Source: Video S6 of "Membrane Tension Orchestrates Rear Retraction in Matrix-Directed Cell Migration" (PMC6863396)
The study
The authors film cancer cells and fibroblasts moving in fibrillar 3D cell-derived matrix or on stiffness gradients, and test how the plasma membrane, caveolae (small membrane invaginations) and Rho signalling to actin relate to movement of the cell rear.

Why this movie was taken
To test what acute inhibition of the Rho-effector kinases ROCK and PKN does to caveolin-1 in a migrating cell. A live A2780 human ovarian cancer cell in cell-derived matrix expresses mCherry-caveolin-1 (shown in grey; caveolin-1 is a major component of caveolae). It is filmed untreated for 5 min, then Y-27632 (10 µM in the methods) is added to the medium and filming continues for about 60 min. Refocusing after addition took up to about 5 min, so expect a gap or focus change. Single panel, spinning disc confocal, 63x. The printed clock runs from 0 to 4440 s over 73 frames, roughly one per minute on average. Drug addition is not known to be marked in the frames. No scale is stated. Part of another cell is visible at upper left.

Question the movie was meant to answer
Does the distribution of caveolin-1 in the cell change after the inhibitor is added, and if so where and how soon?

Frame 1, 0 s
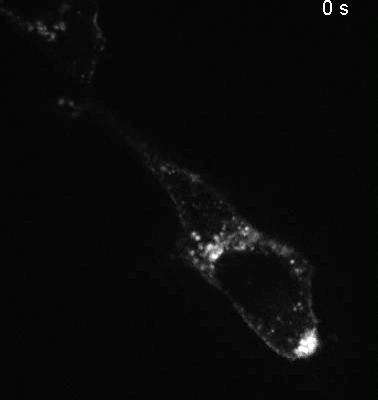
This A2780 cell is strongly polarised, with its largest caveolin-1 store at one pole. A dense mCherry-caveolin-1 patch caps the blunt end just behind the dark, label-free nucleus, while the opposite end tapers into a long, weakly labelled extension reaching toward the neighbouring cell. The blunt end is probably the rear, although one frame cannot show direction of travel.

Caveolin-1 also thinly outlines the plasma membrane and fills a cluster of puncta on the extension side of the nucleus, probably Golgi and endosomal pools. At this resolution the rear cap could be packed caveolae, folded membrane or vesicles just beneath the surface.

In other work, caveolae form where caveolin-1 and cavins bend the membrane, and they flatten when tension rises, so a caveola-rich rear would fit low membrane tension there. RhoA acts through ROCK, which raises myosin II activity, and through PKN to organise contractile actin that pulls the rear forward. Y-27632 blocks both kinases, so the experiment asks whether the cap depends on their continued activity. If it does, caveolin-1 should disperse or be internalised after the drug; if not, the cap should persist. By the protocol this is the untreated state, the baseline for that comparison.

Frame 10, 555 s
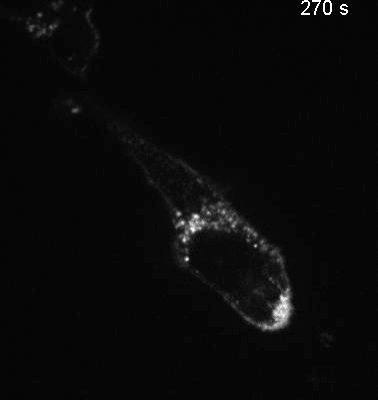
The cell is migrating with its caveolin-1 cap at the back, so the earlier guess that the blunt end is the rear now holds. Over 270 s on the printed clock, still within the untreated period by protocol, the rear retracts at a fairly steady pace toward the long extension. The nucleus and its perinuclear caveolin-1 puncta travel with it, while the extension's far tip barely moves. The cell therefore shortens as its body advances into a widening extension. RhoA-driven actomyosin contraction probably powers this retraction, although neither actin nor myosin is labelled here.

The cap keeps up with the moving rear throughout, but changes from a compact patch into a looser crescent along the rear membrane. Caveolae may be spreading as that edge rounds, or the cap may be turning in the focal plane. Since this happens before the drug, modest spreading alone later would not show dependence on ROCK or PKN; loss of rear enrichment would be more telling.

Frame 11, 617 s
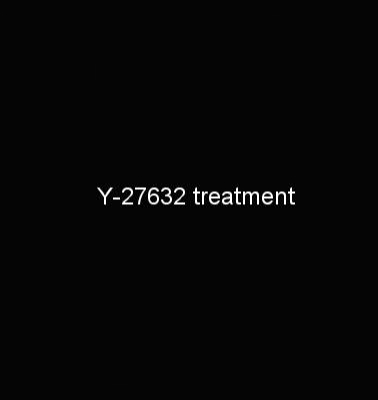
The cell now meets the ROCK/PKN inhibitor: a "Y-27632 treatment" card replaces the image, so this moment shows nothing of caveolin-1 or the cell, and the darkness is not a loss of signal. The card does confirm that everything up to 270 s on the printed clock was untreated. The baseline is therefore a retracting rear that carries a dense caveolin-1 crescent, with a separate perinuclear pool ahead of the nucleus.

Y-27632 crosses membranes and competes with ATP in the kinase pocket. In other cells, myosin light chain phosphorylation falls within minutes and stress fibres follow, so contractility here is probably dropping while the cell is out of view. Because refocusing can take up to about 5 min, the earliest response may be missed. If the crescent is already altered when imaging resumes, the change can be timed only to within that gap, and a shifted focal plane must be considered too.

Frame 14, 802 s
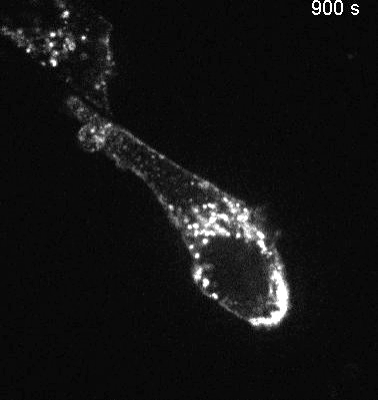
The rear caveolin-1 store has survived the first exposure to ROCK/PKN inhibition. When the cell reappears, at 900 s on the printed clock, a dense crescent still lines the rear membrane behind the nucleus and reaches further up one flank than before, while the opposite rear flank carries only a thin membrane line and a few puncta. If the clock ran through drug addition, exposure is at most about 10 min and may be much shorter, so persistence does not yet show that caveolin-1 can do without the kinases. In other cells, assembled caveolae are long-lived, so loss could lag behind falling contractility, which nothing here reports. The neighbour is brighter too, so signal levels cannot be compared across the gap. Faint streaks just inside the crescent could be internalising vesicles or membrane folds.

The rear probably went on retracting while out of view. The neighbour, the extension's tip region and a faint speck of debris reappear displaced in the same direction, so the field has shifted. Against them the rear lies further forward by roughly the distance it covered in the untreated 270 s, although the gap is more than twice as long. It therefore slowed on average, or stopped part-way.

The perinuclear pool remains ahead of the nucleus. The small caveolin-1-lined bulge beside the front extension was already there before the drug, though dimmer, whereas the finger-like tip now reaching beyond it was not visible then.

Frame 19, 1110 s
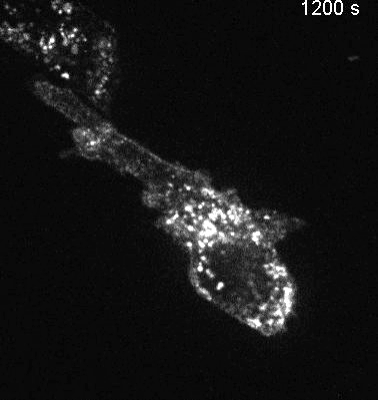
The rear caveolin-1 store is now breaking up under ROCK/PKN inhibition, just as the rear stops retracting. The crescent is largely intact until 960 s on the printed clock, loosens from about 1020 s, and by 1200 s is a thinner, broken line with separate puncta inside it. Its survival at 900 s was therefore a delay rather than independence from the kinases, if the drug is the cause.

The rear edge creeps slightly forward until about 1020 s and then slips backward a little further than it had gained, as expected with less myosin pull. Caveolae there may be flattening or being internalised; the inner puncta fit internalisation, but could also be membrane folds. A focal shift could contribute, since haze appears over the nucleus, though the cell is also spreading: its outline covers about 15% more area by 1200 s.

Ragged protrusions are already sprouting ahead of the nucleus at 960 s, before the crescent loosens, and soon appear on both flanks. The bulge becomes ruffled, and the front tip lengthens past the neighbour. Lower contractility probably leaves Rac-driven actin polymerisation less opposed, as in other cells given Y-27632. The perinuclear puncta spread into this broadening region.

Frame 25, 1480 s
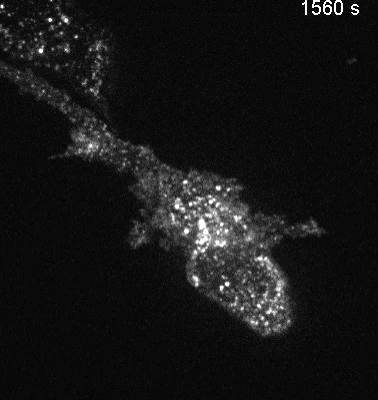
The cell has now lost most of its rear caveolin-1 bias under ROCK/PKN inhibition, and front and rear have uncoupled. By about 1380 s on the printed clock the broken crescent is a scatter of separate puncta, and by 1560 s these are finer and spread across the rear, with only a weak line left on one flank. Signal at the rear falls by about a third from 1200 s while signal over the nucleus rises by nearly a fifth, so caveolin-1 is being spread out as well as thinned. The rear edge slips back only slightly more, until about 1320 s, and then holds, so dispersal is not a by-product of retraction.

The front keeps growing: the main extension slides past the neighbour and out of view by about 1440 s, while the flank protrusions lengthen into ragged, branched processes. Actin assembly probably continues without enough myosin pull to bring the body along.

Caveolae are probably disassembling, spreading in the membrane or being internalised. Bleaching is not the main cause, because the cell's total signal does not measurably fall. However, puncta now lie over the nucleus and the neighbour's puncta look smaller, so a lower focal plane or flattening may exaggerate the loss.

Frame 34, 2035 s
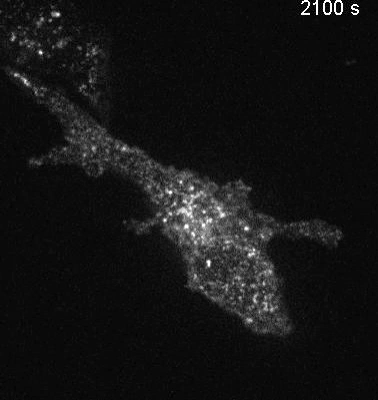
Caveolin-1 loses its remaining rear bias in the inhibited cell, about 20 min after imaging resumed. The bright lines still flanking the nucleus at 1680 s on the printed clock break up by about 1920 s, and by 2100 s fine puncta cover the rear at a density similar to the rest of the cell, with the rear end now dimmer than the perinuclear region. The perinuclear cluster also fades, but the neighbour dims too and the sharpest drop comes within the last minute, which fits a focal change better than bleaching. The even spread is stronger evidence than the dimming.

The rear still does not advance. The rounded rear becomes angular and the waist ahead of the nucleus fills in, as expected if a less contractile cortex lets the cell drape between adhesions, though adhesions are unlabelled. The perinuclear puncta nevertheless shift forward, so internal membranes can move while the rear edge holds.

Protrusion is now selective: one flank process lengthens and broadens at its tip, the bulge's process elongates, and the opposite flank process thins. The main extension's tip is back in view by 2040 s, narrow and bright, so it has either retracted or partly left focus.

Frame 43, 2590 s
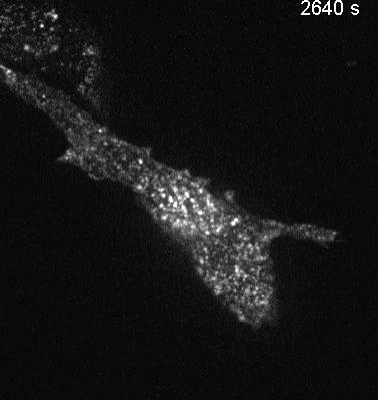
The inhibited cell's rear moves forward again, slowly, without rebuilding a caveolin-1 cap. Between about 2340 and 2640 s on the printed clock the rear edge draws in by roughly half the distance it covered in the untreated 270 s, at about a third of that pace, and narrows into a taper. Fine puncta stay spread across it throughout. Residual myosin activity, elastic recoil or pull from the front could drive this; whichever it is, slow rear advance does not gather caveolin-1. The perinuclear puncta move forward as well, so part of the body is probably following.

The cell also simplifies its shape. By about 2400 s it withdraws the short process and the ragged lobe on opposite flanks and shortens the bulge's process. Its main extension persists and thickens, with its tip at or past the edge of view. Protrusions can therefore still be withdrawn under Y-27632, perhaps through actin disassembly, weak adhesion or residual myosin activity.

The perinuclear puncta look brighter than at 2100 s, as changing focus or trafficking would produce. Puncta now largely cover the nuclear region, so the plane may be nearer the cell surface, and some of the even spread could be membrane seen face-on.

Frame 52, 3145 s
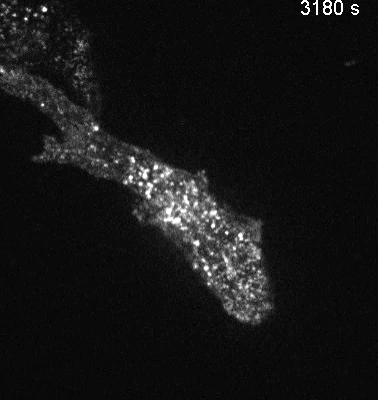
The inhibited cell abruptly gives up its long rear-flank process as its slow rear advance comes to an end. The rear edge gains a little more ground until about 2940 s on the printed clock and then stops. The process thins until 2880 s, collapses to a short spike by 3000 s and is a blunt corner by 3120 s. Slow thinning followed by fast recoil suggests that its tip adhesion let go and stored membrane and cortical tension, perhaps with residual myosin activity, pulled it in. Caveolin-1 does not form a cap at the collapsed site or at the advanced rear, so neither local retraction nor slow rear advance is enough to gather it.

The rear tip becomes rounder, still covered by fine, scattered puncta. Protrusion continues elsewhere: the short process at the base of the main extension lengthens, and a small ruffle appears on the flank opposite the lost process by 3000 s.

The perinuclear puncta look coarser and cover a longer stretch of the cell. Endosomal clustering or transport could do this, as could a small focal change.

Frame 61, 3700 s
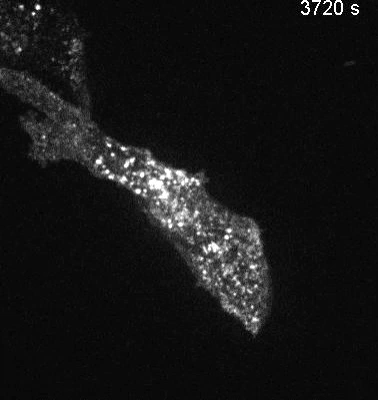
The inhibited cell still does not rebuild its rear caveolin-1 cap, and its rear now extends slightly backward, giving up about a third of the ground it had gained under the drug. The rounded tip sprouts a small point by 3360 s on the printed clock, and by 3720 s it has become a distinct taper. Weakened myosin pull probably lets the rear protrude or spread along a matrix fibre, though the matrix is not visible. A few puncta gather at the tip, but the rest stay scattered across the rear, so this is not the dense crescent seen before the drug.

At the front, the short process beside the main extension broadens from about 3480 s into a ragged, multi-lobed sheet carrying only fine, weak caveolin-1 signal. The small ruffle on the flank is withdrawn by about 3360 s, so protrusion remains selective.

Coarse perinuclear puncta reach further forward and merge into bright clumps by 3600–3720 s. Endosomal transport and clustering are likely, but whether they contain caveolin-1 from the lost cap is unknown.

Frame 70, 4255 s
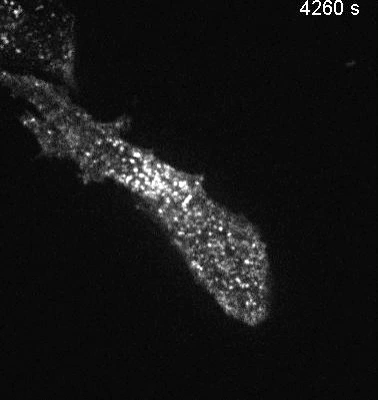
The inhibited cell regains a blunt, rounded rear but not the caveolin-1 cap that marked it before the drug. The backward taper shortens and is gone by about 3960 s on the printed clock, and the angular flank corner smooths by 4260 s. The tip only recovers the ground it had just lost and then stops, so this is probably local release and rounding rather than renewed rear retraction. Fine puncta stay scattered across the rear, so a blunt shape alone does not gather caveolin-1, even almost an hour after imaging resumed.

Protrusion continues near the front: small spiky lobes form on one flank from about 4080 s, and a new process emerges on the opposite flank by 4200 s and lengthens. Rac-driven actin assembly with weak contractility would explain these multiple sites.

Coarse puncta ahead of the nucleus regroup into a compact cluster, now the cell's strongest caveolin-1 store. Endosomal transport is likely, though slight focal change could contribute.

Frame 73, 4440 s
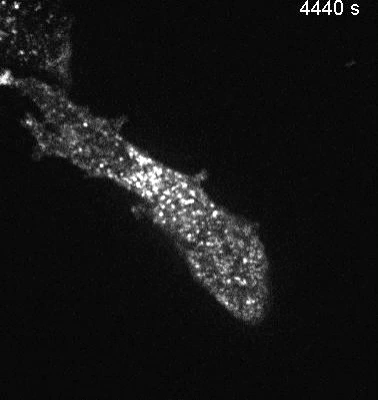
The inhibited cell ends the movie stalled and without its rear caveolin-1 cap. Its rear edge stays almost in place, lined by scattered fine puncta. At the front, the main extension narrows near the neighbour and a dense caveolin-1 spot brightens at its end by 4440 s on the printed clock. This could be membrane gathering as the tip withdraws, though the view cuts it off.

Small protrusions keep turning over: the spiky lobes on one flank smooth away while a small ruffle grows further back, and the opposite flank extends a short spike as its newer process shortens. Coarse puncta ahead of the nucleus loosen a little toward the rear, probably by endosomal transport.

Overall, rear enrichment is still present when imaging resumes, loosens from about 1020 s as the rear stops, and is largely lost by 1560 s. It does not return even while the rear creeps forward between about 2340 and 2940 s. That fits a need for ROCK/PKN activity, probably through contractility, but one cell without a vehicle control cannot separate the two kinases, the drug from the stall itself, or exclude focal drift.

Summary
A polarised A2780 cell moves by extending its front and pulling its rear forward, probably through RhoA-driven actomyosin. Untreated (0–270 s, printed clock), the rear retracts carrying a dense caveolin-1 cap that loosens into a crescent, while a separate perinuclear pool lies ahead of the nucleus. The rear probably keeps retracting, more slowly on average, during the gap for Y-27632 addition, and at 900 s the crescent persists. It loosens from about 1020 s, as the rear stops, is broken by 1200 s and is scattered puncta by 1560 s; by 2100 s puncta cover the rear about as densely as the rest of the cell.

Meanwhile the cell spreads, flank processes sprout from about 960 s and the main extension lengthens. Reduced myosin pull with continuing actin assembly would explain this uncoupling. From about 2340 to 2940 s the rear creeps forward about two-thirds of its untreated distance, at roughly a quarter of the pace, without a cap. One long flank process collapses at 2880–3120 s. The rear then slips back into a taper, rounds by about 3960 s and stalls, and the perinuclear puncta coarsen and regroup. At 4440 s the cap has not returned.

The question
Yes: caveolin-1 redistributes, mainly at the rear, changing from a dense cap (0 and 900 s) to scattered puncta (2100, 3180 and 4440 s). Loosening is visible from about 1020 s and rear bias is largely gone by 1560 s. Since the drug entered between 270 and 900 s, these are roughly 2–12 and 11–21 min after addition, if the clock ran through the gap. Rear signal is about 1.3 times the perinuclear signal at 900 s and about 0.6 times at 2100 s.

The movie shows the change clearly but its cause only partly. Bleaching is not the main cause, since the cell's total signal recovers after a dip at 2100 s. Puncta come to cover the once-dark nucleus, so a lower focal plane or cell flattening could hide some edge signal. Brightness jumps and the field shifts across the gap, so levels before and after cannot be compared directly. It is one cell, without a vehicle control, and cannot separate ROCK from PKN or disassembly from internalisation. In another movie of this study, a cell keeps its rear caveolin-1 for about 9 min untreated and rebuilds it after an osmotic shock is reversed, so exchanging medium need not abolish a cap. In RPE1 cells, Y-27632 blocked the return of caveolae to the rear after hypo-osmotic shock (PMC11509677), which supports a need for contractility.

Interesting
1. The rear crescent is still dense at 900 s and breaks up as the rear stops moving. Caveolin-1 may leave because contractility falls and membrane tension shifts, or because the cell stalls: rear caveolae are reported to persist for hours until cells stop or turn (PMC7984637). Moderately sure of the delay, unsure of the cause. Test: image a myosin reporter, a tension probe and cavin-1 together, with washout, separate ROCK or PKN depletion, and cells that stall without drug.

2. The rear creeps forward (about 2340–2940 s), a flank process collapses (2880–3120 s) and the rear rounds again (by about 3960 s), but none of these gathers a cap. Slow rear advance, local retraction or blunt shape may be insufficient without Rho signalling. Fairly sure of the observation. Test: laser-cut processes or activate RhoA locally, with and without inhibitor.

3. Perinuclear puncta coarsen, spread forward, and regroup by about 4260 s. Former cap caveolin-1 might enter endosomes, or ROCK/PKN inhibition might alter endosome transport independently. Low confidence, because focus varies. Test: photoconvert rear caveolin-1 and follow it with endosomal markers in z-stacks.

